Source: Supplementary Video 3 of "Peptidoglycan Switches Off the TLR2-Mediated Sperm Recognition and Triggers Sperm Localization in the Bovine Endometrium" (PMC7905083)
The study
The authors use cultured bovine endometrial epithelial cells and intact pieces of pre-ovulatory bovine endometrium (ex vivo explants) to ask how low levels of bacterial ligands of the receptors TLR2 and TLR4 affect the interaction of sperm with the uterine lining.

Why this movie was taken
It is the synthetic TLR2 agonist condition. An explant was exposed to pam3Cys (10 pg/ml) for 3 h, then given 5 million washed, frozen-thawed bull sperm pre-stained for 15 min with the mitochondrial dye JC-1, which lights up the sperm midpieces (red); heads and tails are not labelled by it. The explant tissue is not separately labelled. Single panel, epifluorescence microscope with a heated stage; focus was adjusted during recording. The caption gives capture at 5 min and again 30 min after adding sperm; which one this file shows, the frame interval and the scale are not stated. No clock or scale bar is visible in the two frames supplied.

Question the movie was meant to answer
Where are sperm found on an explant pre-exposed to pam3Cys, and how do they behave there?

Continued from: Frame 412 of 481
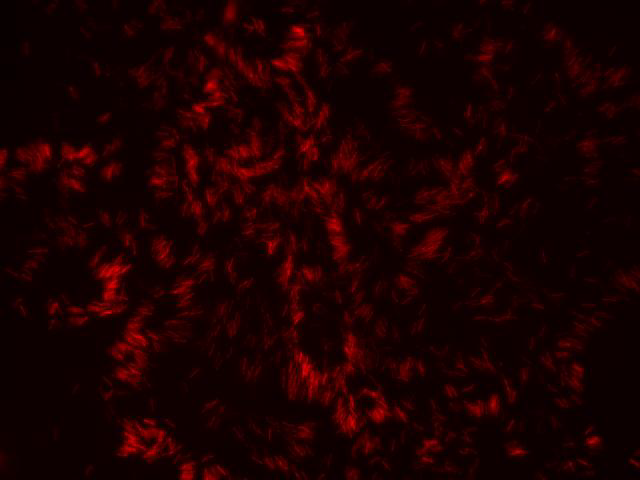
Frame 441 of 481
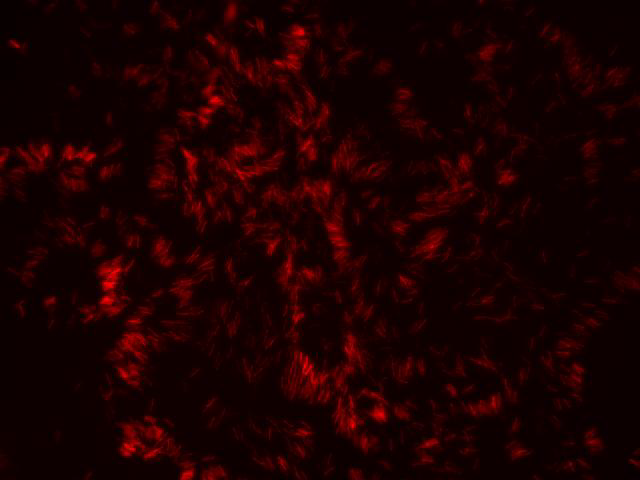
The left-hand patch is gaining sperm from the loose cluster. The cluster's inner streaks draw up against the patch's lower end, leaving the space between them emptier while the patch lengthens downward and brightens. Tilting alone would not empty one site as its neighbour fills, so several sperm have probably joined, although their attachment is unseen.

The swimmer from the upper-left group keeps an even pace for more than three midpiece lengths (some 45 µm) and reaches the fringe of the upper crowd. Near the end, another midpiece separates from the tip of the streak above the outlying pair and heads out over bare tissue; it could be a long-held sperm or the one that recently arrived at the pair. A further bright midpiece appears at the field's edge above that group and moves inward, a newly arriving swimmer.

The dark centre in the patch below narrows and widens as its sperm beat but stays in place. Midpieces at the pocket's lower end resolve into a parallel row, and both main gaps persist without traceable entry.

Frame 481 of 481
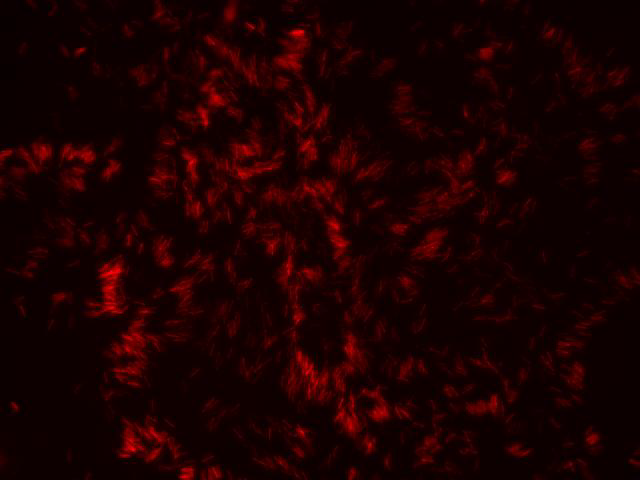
Free sperm keep crossing the bare tissue while most of the settled population beats in place. The swimmer from the field's edge advances more than five midpiece lengths (about 70 µm) toward the upper crowd, and near the end it meets, or passes over, the sperm that left the tip above the outlying pair, which has crossed about five lengths the other way. Another enters from the field's lower edge and swims some six lengths (about 80 µm) through the bare corner.

Below the upper-left group, a sperm leaves the scattered cells above the left-hand patch, crosses about three and a half lengths of bare tissue and comes to lie against the outlying pair, where it stays to the end. This looks like capture, though attachment itself is unseen.

The left-hand patch ends as a longer stack of parallel midpieces, keeping the sperm it gained. The pocket and ring keep their gaps and remain possible gland openings, without traceable entry. Restrained, motile sperm thus exchange with swimmers, but only an untreated explant could show what TLR2 priming contributes.

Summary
Washed bull sperm power their tails with flagellar dynein, using ATP from glycolysis and midpiece mitochondria; contact with the endometrium can hold them in place while they beat. JC-1 showed polarised midpieces throughout. Total signal fell by about 9%, gradually, so bleaching is a likelier cause than depolarisation. The frame interval is unknown, so times are frame numbers.

At frame 1 most sperm had already settled in dense patches, along an elongated pocket and around a small lower gap. These main sites persisted to frame 481 while midpieces swung, fanned and re-stacked, probably around restrained heads.

The settled population nevertheless exchanged cells with its surroundings. Single swimmers crossed bare tissue from the first frames (1–53 and 21–69) to the last (435–481), typically at 0.1–0.2 midpiece lengths per frame. Some left groups (about 111, 335 and 397) and some met other groups (about 165, 305 and 470). A cluster held at the field's edge moved off from about frame 135 and travelled about seven midpiece lengths (some 90 µm). It broke up beside the left-hand patch by about 255, and sperm from the resulting cluster joined the patch from about 380. A clump from the upper-left group left the field at about 280–320. As a share of total signal, the left-hand patch rose by about a fifth after frame 300, and the upper-left group fell by about an eighth over the movie.

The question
The movie answers it partly. On this pam3Cys-exposed explant, sperm concentrate in patches and along the borders of the pocket and lower gap. Most behave as restrained, motile cells, while a few swim free, singly or in a cluster, and can leave or join the patches.

The borders could be gland openings or folds, as the tissue is unlabelled. No sperm was followed inside, but sperm deep in a gland could be out of focus, so the dark gaps do not exclude entry. The paper's companion movies give context. With peptidoglycan, a natural TLR2 ligand, sperm also form dense, parallel, stationary stacks; with CD44 blocked as well, most positions change and sperm criss-cross the field. The movie captioned without a ligand shows discrete clumps at gland openings. Magnification and frame timing are not matched, so these fit ligand-promoted, CD44-dependent holding but do not measure an effect of pam3Cys.

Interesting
1. A cluster of sperm left its site and travelled in a row (frames 135–255). Bull sperm form aligned, dynamic clusters in viscoelastic fluid (PMC5466690, PMC9535079), so fluid coupling through mucus is likely; a moving mucus strand or head-to-head adhesion are alternatives. Confident of the travel, moderately sure it was swimming. Test: label mucus and heads, and repeat after removing mucus.

2. Holding is reversible for some cells (frames 111, 335 and 397) while large patches persist. Weak binding, brief contact or passing at another depth could explain the leavers. Confident that sperm separate from groups; unsure that receptors had bound them. Test: sparsely label heads, follow individuals in three dimensions and block CD44 during recording.

3. The left-hand patch grew by drawing in neighbours and kept its parallel stacking (frames 380–481). Surface grooves, adhesion to held sperm or hydrodynamic alignment could do this. Confident of the gain, not the cause. Test: image heads, flagella and surface relief at high speed, comparing explants with flat epithelial cultures.

